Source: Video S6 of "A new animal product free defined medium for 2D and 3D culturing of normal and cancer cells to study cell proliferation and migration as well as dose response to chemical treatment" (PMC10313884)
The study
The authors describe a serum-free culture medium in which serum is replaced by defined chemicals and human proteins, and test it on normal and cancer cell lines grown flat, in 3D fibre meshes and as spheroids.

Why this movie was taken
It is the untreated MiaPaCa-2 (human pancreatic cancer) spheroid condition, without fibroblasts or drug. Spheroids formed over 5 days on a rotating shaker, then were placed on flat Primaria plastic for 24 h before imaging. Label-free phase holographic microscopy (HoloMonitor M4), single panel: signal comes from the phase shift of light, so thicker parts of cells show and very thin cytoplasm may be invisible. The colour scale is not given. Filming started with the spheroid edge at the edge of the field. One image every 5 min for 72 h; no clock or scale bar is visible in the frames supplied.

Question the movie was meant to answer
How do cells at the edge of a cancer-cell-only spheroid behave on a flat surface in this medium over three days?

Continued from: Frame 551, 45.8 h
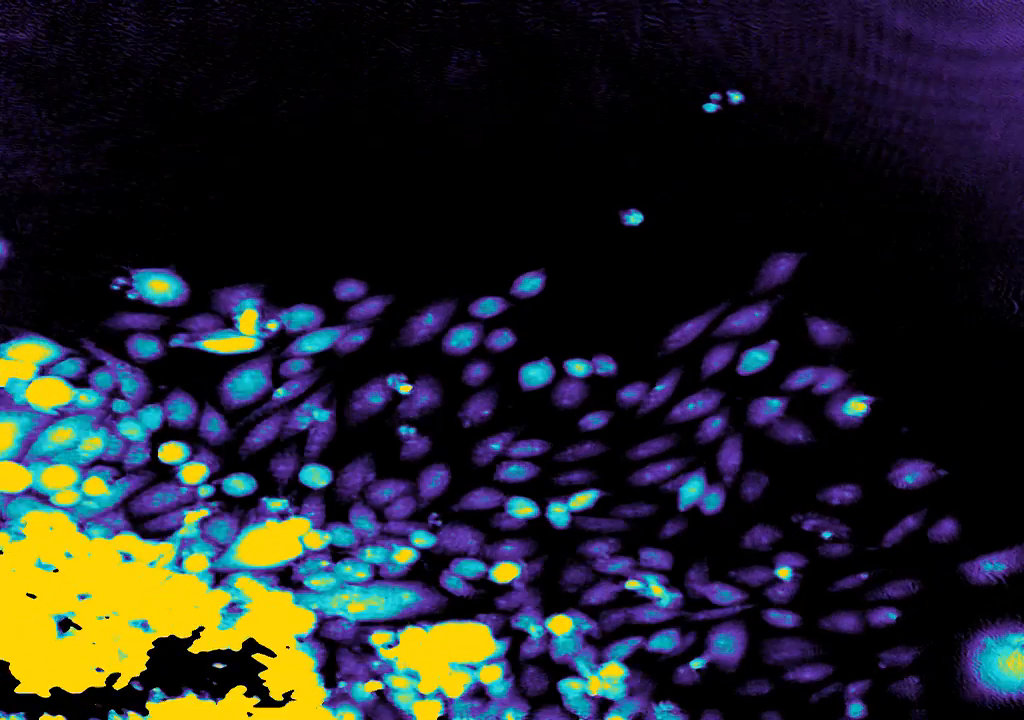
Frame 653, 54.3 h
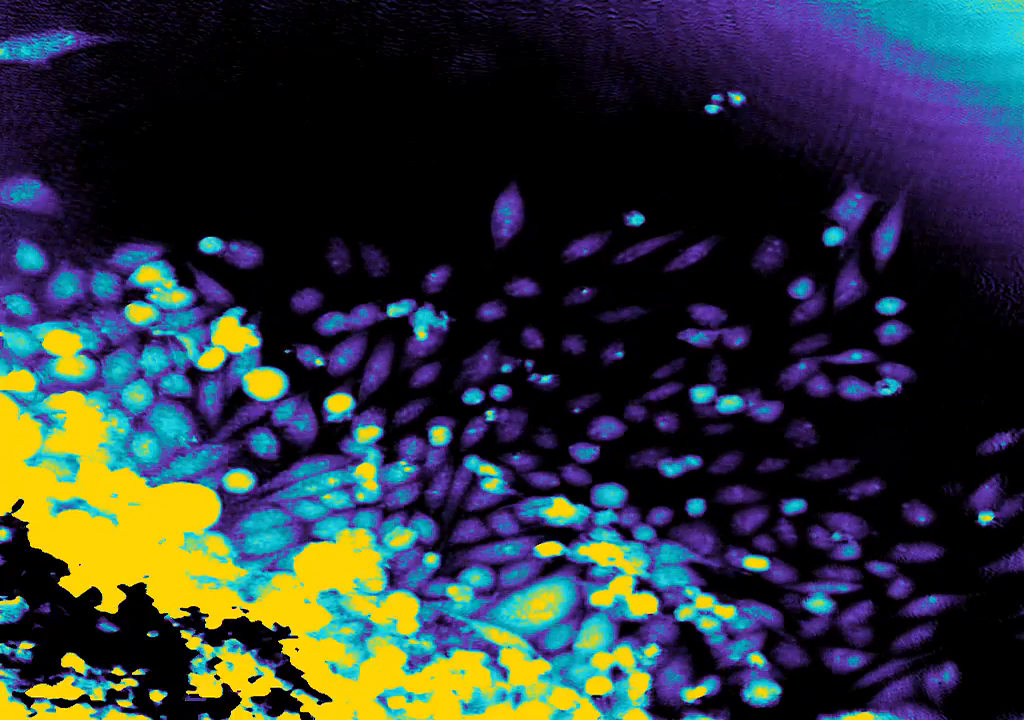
The outgrowth is evening out: migrants have filled the bay between the wedge and mid-front, so the front now spans the field more uniformly. One spindle advanced in mid-front, extending a long outward process by 52.9 h, then stalled as the process retracted or became undetectable. Its neighbour reached toward a fixed compact body by 47.2 h and, after 48.7 h, stayed beside it without displacing it. Other spread cells entered from outside the field, well ahead of the flank.

Division continues near the leading edge: a cell thick at 51.5 h was a close pair by 52.9 h. The knobbly leader rounded into a smooth ball by 48.5 h, stayed round for over two hours, was a dumbbell at 50.8 h and then two cells, so it divided slowly and its knobs were no barrier. Farther back, an unusually large flat cell rounded at about 52.5 h and remains undivided, perhaps a slow mitosis in a polyploid cell, although detachment is possible.

The smooth dome still bulges from the spheroid, and between 52.7 and 53.7 h a ragged clump nearby compacted into a second, freestanding dome, suggesting cells still cohere in three dimensions. The raised background makes both look fused with their surroundings.

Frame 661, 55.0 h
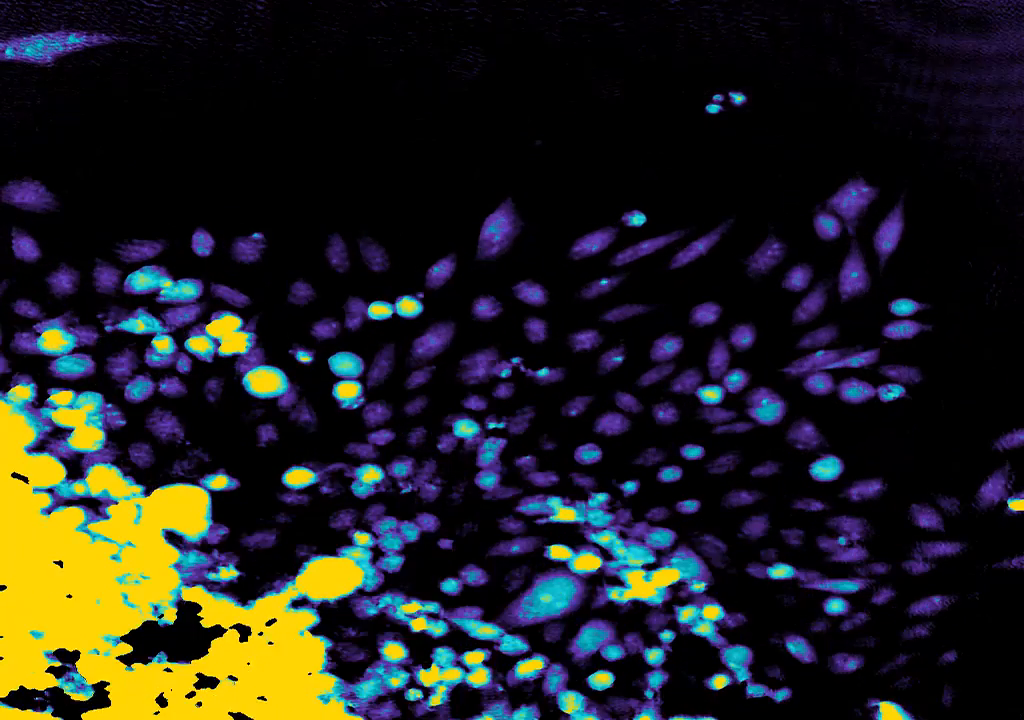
Several cells are passing through division almost together, while the front holds its position over these 40 minutes. Toward the outer flank, a thin, elongated cell stayed flat until 54.6 h, then became thick and round by 54.9 h where the baseline barely changed, which strongly suggests mitotic rounding. A spindle behind the front near the spheroid also rounded by 54.6 h, thickening even as the local baseline fell. Elsewhere in the outgrowth, a two-lobed body separated into two cells, and a close rounded pair flattened, as daughters do when they rebuild adhesions. The pair where the knobbly leader divided became two smooth, similar rounded bodies, consistent with its daughters, still not respread.

The unusually large rounded cell remains undivided after at least two hours, consistent with a delayed mitosis. The apparent thinning beside the spheroid is a baseline reset, not retraction, and the domes still bulge distinctly.

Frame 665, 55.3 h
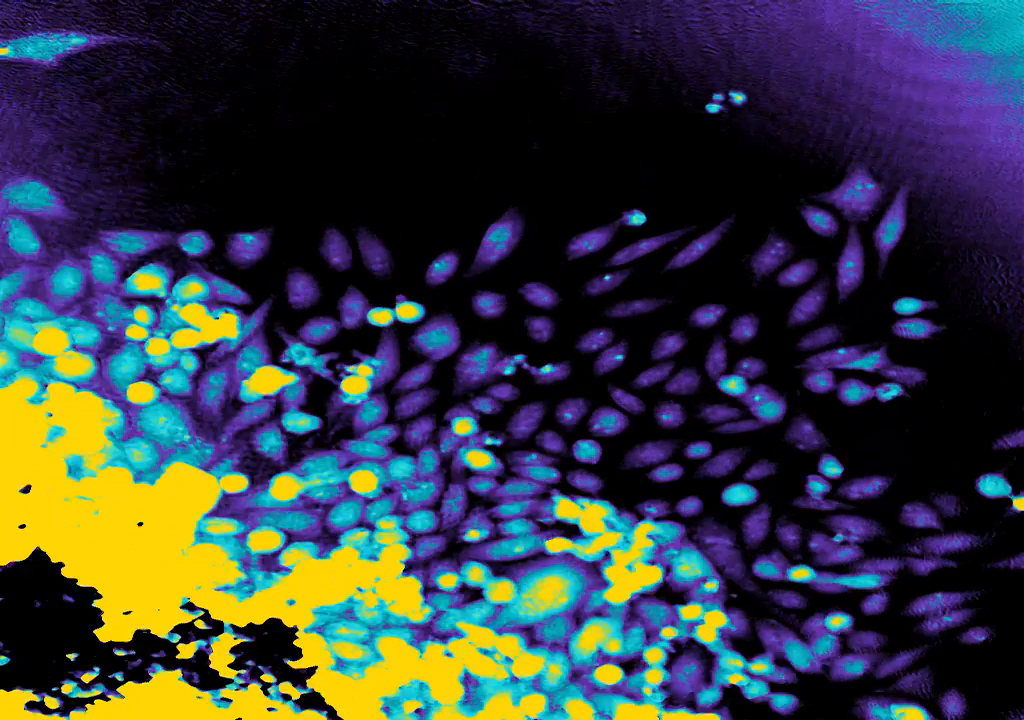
Division continues along the outer flank while the front holds its position. The thin cell there that rounded by 54.9 h has given way to two smaller, adjacent bodies, most likely daughters, which supports reading its rounding as mitosis. A neighbour closer to the spheroid and another cell farther out on the flank, both flat at 55.0 h, are now compact and thick. Cells around the nearer one stayed thin, so its rounding is real and probably mitotic.

The unusually large rounded cell has lost its smooth outline and now tapers to a point, still undivided. It may be respreading without cytokinesis (mitotic slippage) or deforming early in division. Beside it, the cell that rounded by 54.6 h split into two bodies by 55.2 h, and these have turned ragged, probably daughters blebbing as they respread, although fragmentation is possible.

The thickening toward the spheroid, including the domes' apparent merging, accompanies a raised baseline, so it is not growth or fusion. It again reveals broad cells in a nearly continuous layer.

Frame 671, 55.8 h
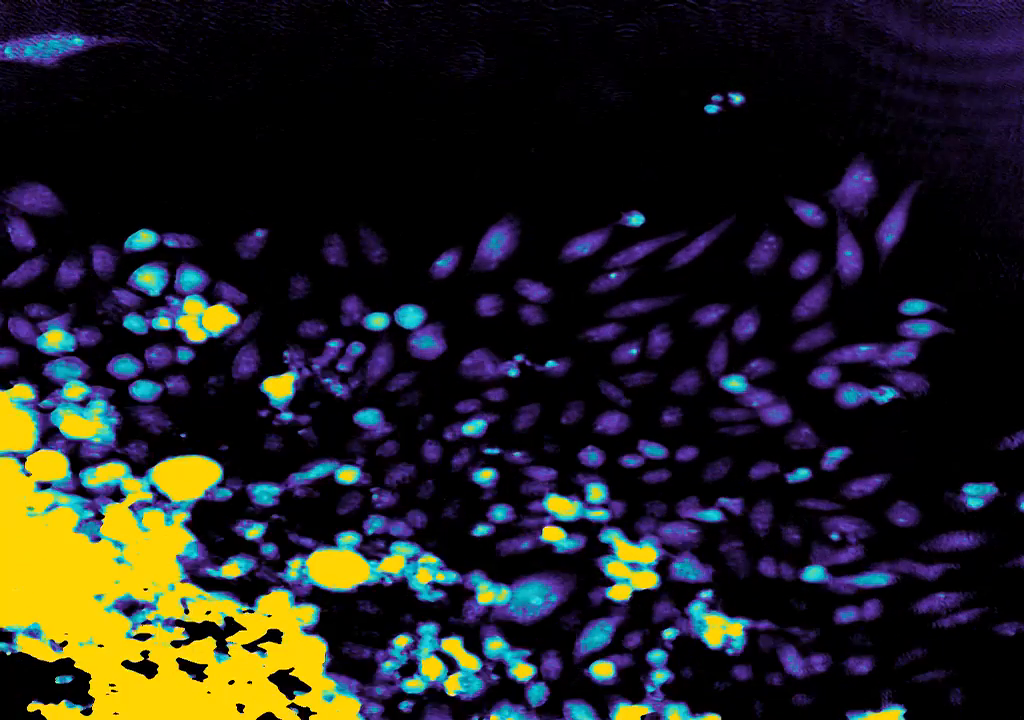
Divisions begun along the outer flank are being completed, while the front holds its position. The small pair reported at 55.3 h has parted into two separate cells. The rounded neighbour nearer the spheroid gave way to two thin, adjacent bodies, and the one farther out stretched and is now two-lobed, consistent with cytokinesis. Both were therefore probably mitotic. Near the front on the spheroid side, a flat cell has become compact and thick despite a falling baseline, so it is a new mitotic candidate.

The unusually large rounded cell drew out at both ends by 55.5 h, then contracted into a smaller, angular body among tiny fragments, without clear daughters. I now doubt simple delayed mitosis: this unstable contraction better fits failed division, blebbing or early death. The rounded body beside it has also given way to small, thin pieces, either fragments or respreading daughters.

The falling baseline explains most gaps near the spheroid, but two smooth domes again stand apart, confirming they never fused.

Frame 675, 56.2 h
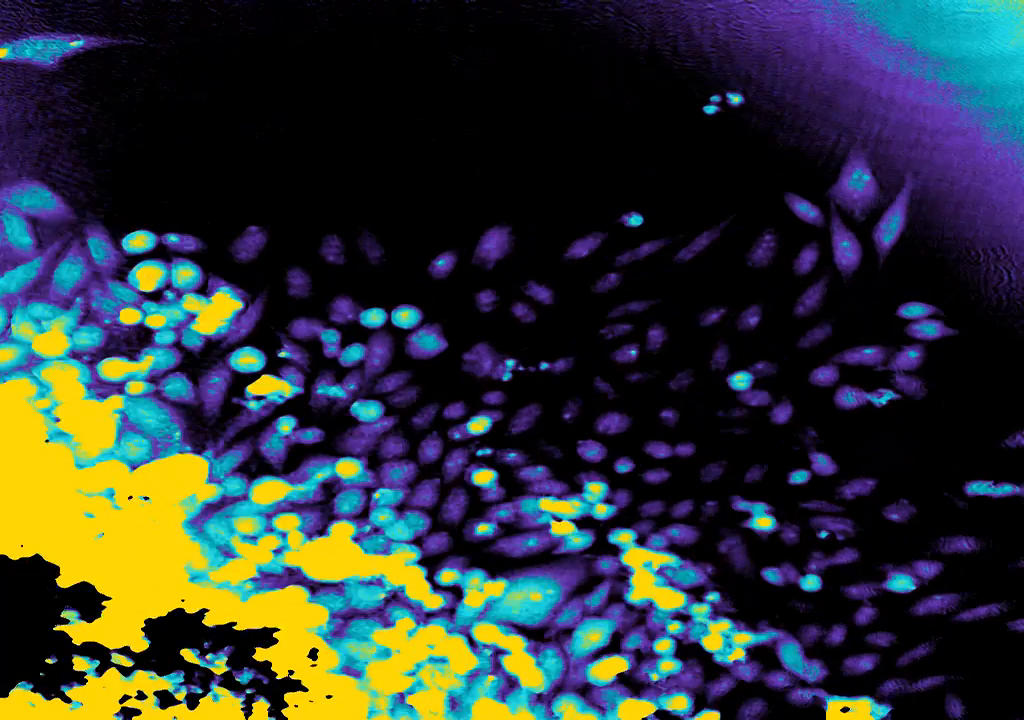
Cells within the outgrowth keep entering and leaving division while the front holds its position. A spindle between the spheroid and the nearby front, flat at 55.8 h, had thickened by 55.9 h and is now a smooth round body. Cells close beside it stayed thin, so a raised baseline alone cannot explain this; mitotic rounding is likely, though no daughters are visible. On the outer flank, where the baseline stayed low, an elongated cell has become shorter and thicker, a weaker candidate. The two-lobed cell farther out has stretched into a thin, drawn-out shape, consistent with daughters pulling apart as they re-adhere.

The unusually large cell is an irregular, still thick body with ragged material beside it and no clear daughters. It has not respread, which keeps failed division or early death more likely than successful mitosis. Two similar rounded pairs nearer the front persist.

Thickening around the spheroid and the domes' apparent fusion again accompany the raised baseline, which also reveals broad, thin cells filling the ground beside them.

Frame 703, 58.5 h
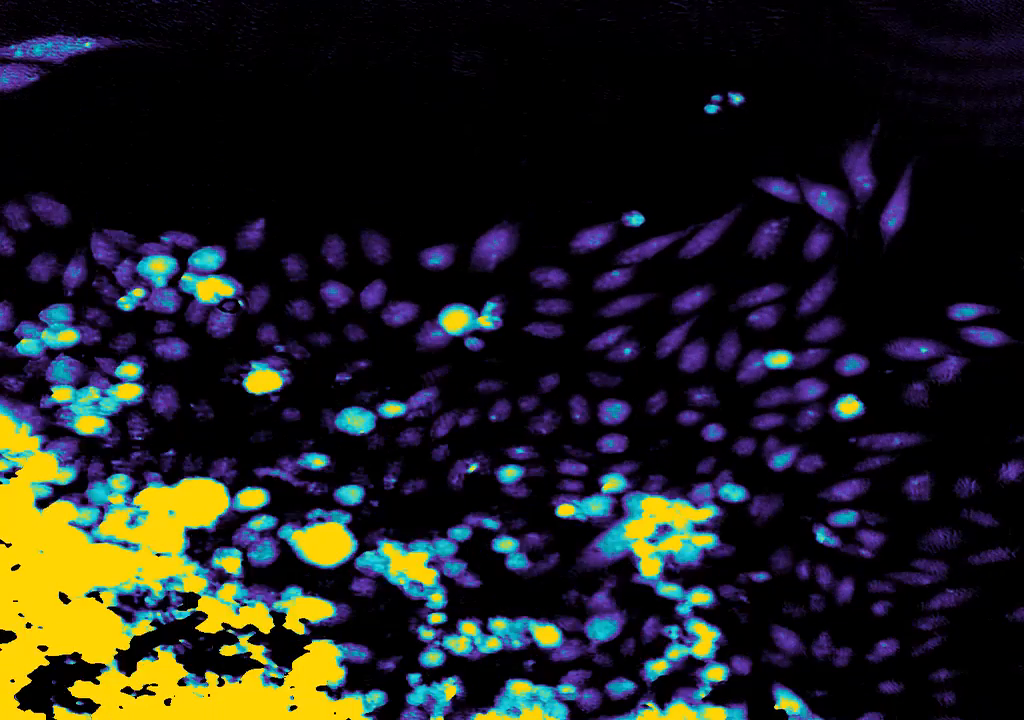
The outgrowth is reorganising more than expanding: leading spindles shifted modestly outward while mid-front held. Two cells that had rounded by 56.2 h completed division: the spindle near the spheroid was two-lobed at 56.3 h and a pair by 56.8 h, and the rounded cell nearer the front was also two small cells by 56.8 h. The unusually large cell, by contrast, remains thick, ragged and undivided six hours after rounding, which argues further against a merely slow mitosis.

Beside the spheroid, the freestanding dome rounded from an oval to a nearly spherical body by 57.3 h. It stayed compact as the baseline varied, suggesting cell–cell adhesion and cortical tension can still compact cells that failed to spread.

A very large spread cell moved outward, mainly after 57.8 h, and now lies against or beneath a cluster of rounded cells. That cluster already stood there at 56.2 h, so the cell ran into it rather than pulling it along. The widening gaps behind it are partly lost signal.

One rounded pair near mid-front flattened by about 58 h, strengthening its reading as respreading daughters. Ragged fragments collected on or beside a flat cell by 56.9 h, and a cell there was thick and round by 58.1 h, as was another beside ragged material on the outer flank; mitosis and early death remain possible without daughters.

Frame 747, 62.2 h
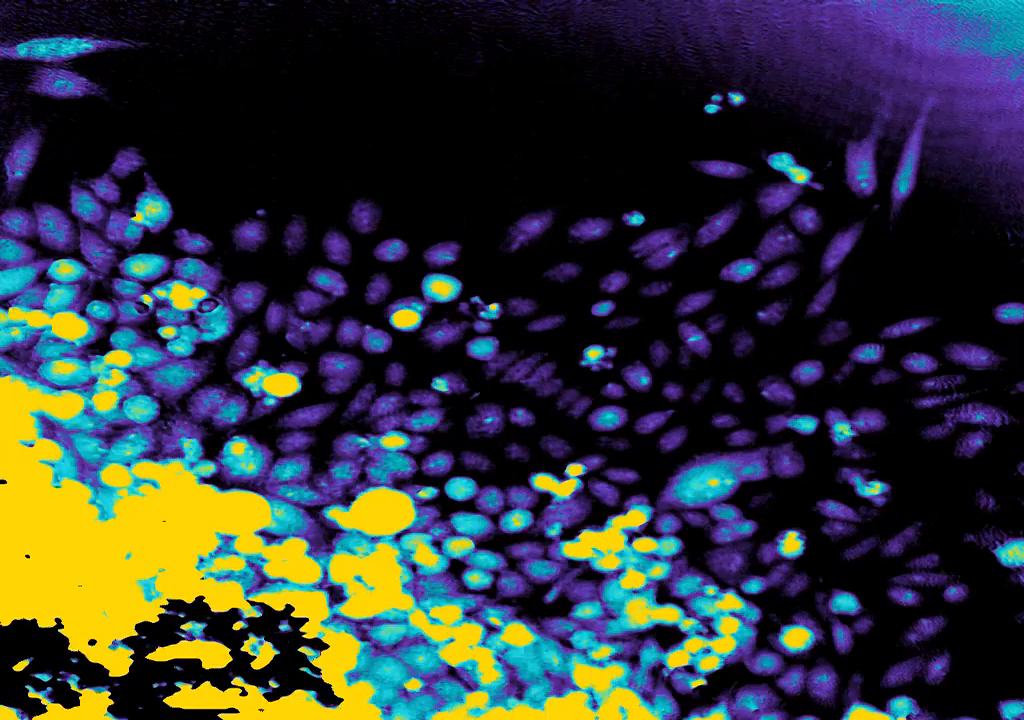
The outgrowth advances unevenly, and division continues at its leading edge. A wedge-tip spindle rounded and thickened by 60.9 h, then was a close pair by 61.6 h, probably daughters. A neighbouring spindle kept crawling outward, while migrants gained ground on the spheroid side of the front.

The very large spread cell crossed to the far side of the rounded cluster by 59.8 h and has since pulled clear, leaving the cluster behind. It therefore was not towing those cells, which were probably loosely attached or resting on it as it passed.

Both smooth domes shifted outward and stayed round, the freestanding one mostly after 60.3 h. Spreading cells beneath or around them may carry them. The rising baseline explains much of the filling nearby.

In mid-front, the rounded cell near fragments left them behind and remains undivided after about four hours. The thick body now beside it approached separately, so they are not daughters. The unusually large cell that rounded at about 52.5 h is still one thick body almost ten hours later and has gained ragged knobs. That is far longer than the mitoses seen around it, so prolonged arrest, failed division or slow death is likelier; attached debris could add to the knobs.

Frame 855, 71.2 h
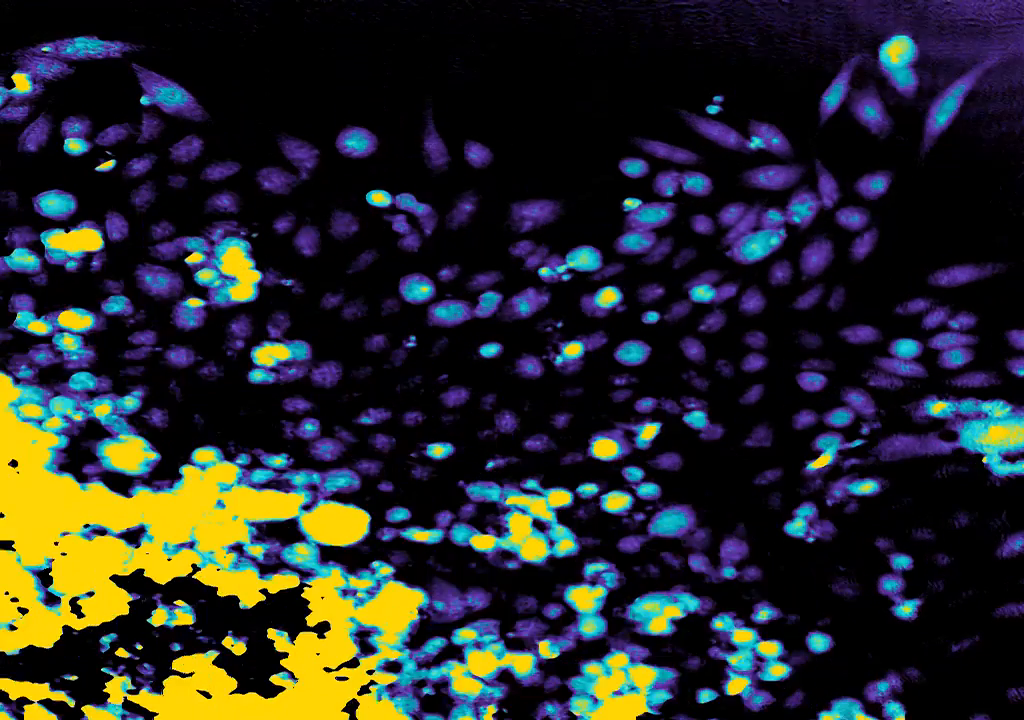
Migration and division are still extending the outgrowth near the end of three days, so the defined medium has not exhausted the cells' motility. In the wedge, the 61.6 h pair parted by 63.7 h. Spindles beside it barely moved until about 66.7 h, then crawled on into empty ground. One of these leaders thickened by 65.2 h after a neighbour slid against or under it. A separate thick round body lay on it from 66.8 h to about 70.2 h, then flattened into cells beside it, so its two stacked lobes now most likely are overlapping cells, not its own division. On the spheroid side, a thick knobbed cell crossed several cell lengths, then flattened into a spindle. Mid-front migrants shrank the bay.

The very large cell reached the outer flank, faster after 66.7 h, drawing out a long tail, as when rear adhesions release slowly. The freestanding dome ended nearer the spheroid, so the outward carriage I suggested was not sustained. The unusually large ragged cell stayed one thick body until about 70 h and is now a lobed cluster. Some 18 h after rounding, that break-up fits death after failed division better than ordinary mitosis. The emptier ground near the spheroid is mostly lost signal: a nearly continuous cell layer was detectable there at 69.7 h.

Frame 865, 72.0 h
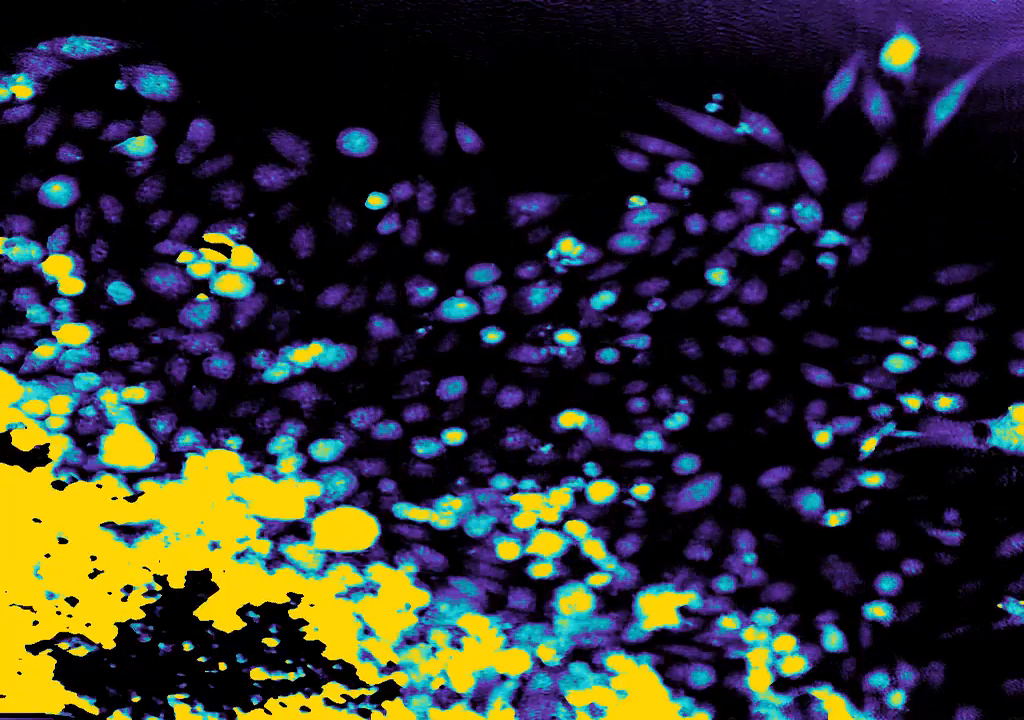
Cells are still dividing at 72 h, while the front holds its position over this last 50 minutes. A flat cell in the outgrowth behind the wedge was thick and round by 71.6 h and is now two small, closely apposed bodies, most likely daughters, where the baseline shifted little. The thick wedge leader has drawn up into one smooth rounded body as the lobe beside it faded from view. It could be entering mitosis or retracting and losing adhesion; with no daughters before the end, the two cannot be told apart. On the spheroid side of the front, a spindle shortened into an oval, consistent with a released tail.

The very large cell keeps crawling out past the outer flank, its tail still stretched. The domes remain distinct. Broad cells revealed beside the spheroid at 71.6–71.8 h faded only as the baseline fell.

Over three days, this medium therefore sustained loosely coordinated crawling and repeated division, while some cells stayed compacted in domes or clumps and others probably died.

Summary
MiaPaCa-2 cells leave a cohesive spheroid by adhering to plastic, flattening, polarising and crawling, while division adds migrants. At 0 h, only a few spindles and polygons had spread beside the thick edge. By 34 h, a broad outgrowth spanned about a third of the field and more spheroid had moved into view. Between 34 and 45.8 h, aligned spindles formed a wedge. Migrants had largely filled the bay beside it by 54.3 h, and the outgrowth, with the spheroid, spanned roughly four-fifths of the field by 72 h.

Division recurred throughout: cells rounded, cleaved, often about an hour later, and respread within hours. Cytokinesis was visible from 6.8 h, in the scout cell, and one scout daughter divided again at 28.3 h, a cycle of about 21.5 h. Leaders divided too, as at the wedge tip between 42.4 and 45.8 h, so division only paused their migration. Not all cells dispersed: smooth domes and clumps persisted, and some cells probably died. Baseline shifts repeatedly hid or revealed thin cytoplasm, so apparent gaps do not prove lost contacts.

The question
Edge cells spread, crawl outward and keep dividing for three days in this medium, forming a loose, uneven outgrowth of spindles and rounder cells. They advance largely as individuals, sometimes aligned with neighbours, while denser layers and compact clumps remain near the spheroid. The movie answers the behavioural question clearly for this edge: 0, 34.0, 45.8, 56.2 and 72.0 h show the advance, while 5.8–8.1, 23.7–26.7, 40.5–43.2 and 71.6–72.0 h show division. It answers only partly how much migration, division and spheroid displacement each contribute, or whether cells stay in contact. With one field and no serum comparison, it cannot show that the medium caused these behaviours.

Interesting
1. A very large spread cell passed a rounded cluster between 58.5 and 62.2 h, then reached the outer flank with a long tail by 71.2 h. It could be a motile polyploid cell. Its migration is clear; its ploidy is a guess. Nuclear and membrane labels with DNA-content measurement would distinguish one cell from several.

2. Smooth domes persisted beside dispersing cells, one compacting from a ragged clump between 52.7 and 53.7 h and becoming nearly spherical by 57.3 h. Cell–cell adhesion and cortical tension may outcompete substrate adhesion locally. Their persistence is clear, the mechanism uncertain. Confocal imaging of cadherins and actomyosin, with myosin or integrin inhibition, could test this.

3. An unusually large cell rounded at about 52.5 h, stretched and contracted between 55.3 and 55.8 h without clear daughters, then stayed a single thick, ragged body until about 70 h before becoming a lobed cluster. Neighbours usually completed mitosis in about an hour, so prolonged arrest, failed division and slow death are plausible, with moderate confidence. Labelled histone and tubulin with a caspase reporter would separate mitotic slippage from death.

